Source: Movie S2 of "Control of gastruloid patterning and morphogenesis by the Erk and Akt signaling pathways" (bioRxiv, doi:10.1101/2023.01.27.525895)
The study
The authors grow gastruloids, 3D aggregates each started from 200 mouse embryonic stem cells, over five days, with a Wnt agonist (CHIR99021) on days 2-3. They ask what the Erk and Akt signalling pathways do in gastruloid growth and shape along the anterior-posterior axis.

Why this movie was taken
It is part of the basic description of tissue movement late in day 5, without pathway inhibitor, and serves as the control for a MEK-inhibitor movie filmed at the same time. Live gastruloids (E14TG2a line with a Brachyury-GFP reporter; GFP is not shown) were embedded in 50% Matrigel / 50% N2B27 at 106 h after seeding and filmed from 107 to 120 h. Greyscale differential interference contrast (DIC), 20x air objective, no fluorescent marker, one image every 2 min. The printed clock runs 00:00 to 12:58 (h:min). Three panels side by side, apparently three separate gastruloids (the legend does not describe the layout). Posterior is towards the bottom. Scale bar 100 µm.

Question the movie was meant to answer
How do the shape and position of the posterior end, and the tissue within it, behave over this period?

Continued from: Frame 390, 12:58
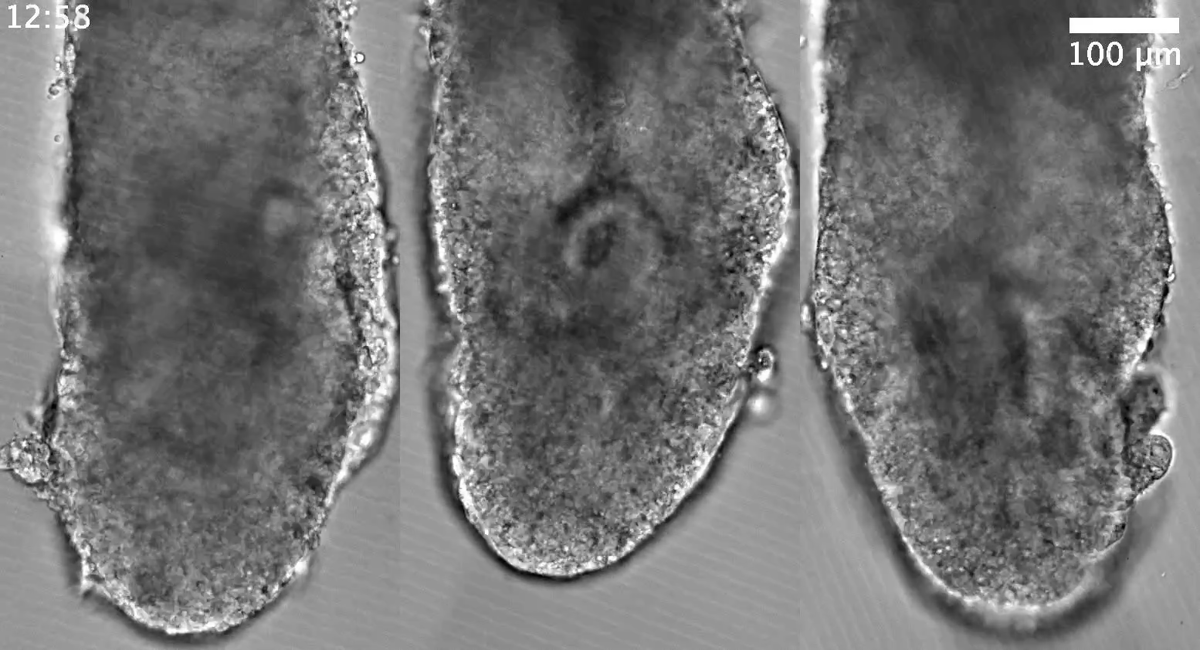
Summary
By 107 h each mouse gastruloid has a compact, rounded posterior end with its axis already established. In gastruloids generally, this pole is tailbud-like, and Wnt and FGF signals maintain progenitors there. With MEK active, all three ends extend into the gel throughout the 13 hours with coherent margins. Left, middle and right tips advance about 260, 185 and 190-225 µm (the right tip blurs late). Two gel particles near the right tip move posteriorly at different speeds (about 3.5 and 5.5 µm/h) and apart sideways, so their motion is probably at least partly matrix pushed by the tip, not stage drift to be subtracted. Advance slows from about 17-31 µm/h at first to 12-16 µm/h by 06:58, then holds at roughly 11-19 µm/h without arrest. Inside, the core flows posteriorly at close to tip speed, while the flanks move at about half that or less for most of the movie and the core further anterior also moves more slowly. The end thus lengthens by a central stream sliding past lagging flanks. Cells gather on the flanks, some invading the gel, and the middle core develops a ringed structure. Proliferation, rearrangement and migration may all contribute, but DIC cannot apportion them.

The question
The posterior ends move steadily outward and stay compact. Comparing 00:00, 03:16, 06:58, 09:50 and 12:58 answers position and shape: every tip advances; the left tip, bluntest at first, sharpens strongly (radius about 170 to 100 µm); the middle changes little; the right sharpens until about 05:40, then becomes blunt again. Body width stays nearly constant about 200 µm and more behind the tip. Movement within is answered at tissue scale: cores flow at about 21-28 µm/h early and 14-16 µm/h late, against about 4-19 µm/h on the flanks, with no region seen flowing anteriorly relative to the gel. Relative to the tip, however, flank and anterior tissue fall behind. Individual cell paths remain unresolved. Without the inhibitor movie, this one cannot show that Erk drives the motion, and three gastruloids give little measure of variability.

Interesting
First, the core outruns the flanks in all three gastruloids. Zebrafish tailbuds show a similar medial flow feeding the progenitor zone (PMC8060277). I am confident of the speed difference, not its cause: the gel may hold the surface, or core cells may be more motile. Tracking sparsely labelled cells in gels of different stiffness, with an Erk reporter and EdU, would separate these and could also explain why the tips slow.

Second, the middle gastruloid's core forms a dark spot from about 06:20, gains a pale rim by 08:24 and becomes an oval ring under a dark arch by 12:58. It could be a lumen in neural or gut-like epithelium. I am moderately confident it is organised tissue, but not of its lineage. Confocal sections stained for ZO-1, laminin, Sox2 and Foxa2 would test this.

Third, some cells on the flanks extend spiky processes into the gel from 08:24, and one elongated cell-like body comes away from the right flank by 11:28. They probably migrate or anchor in Matrigel, while other rounded bodies could be extruded or dying. A caspase reporter with membrane-labelled cells would tell.

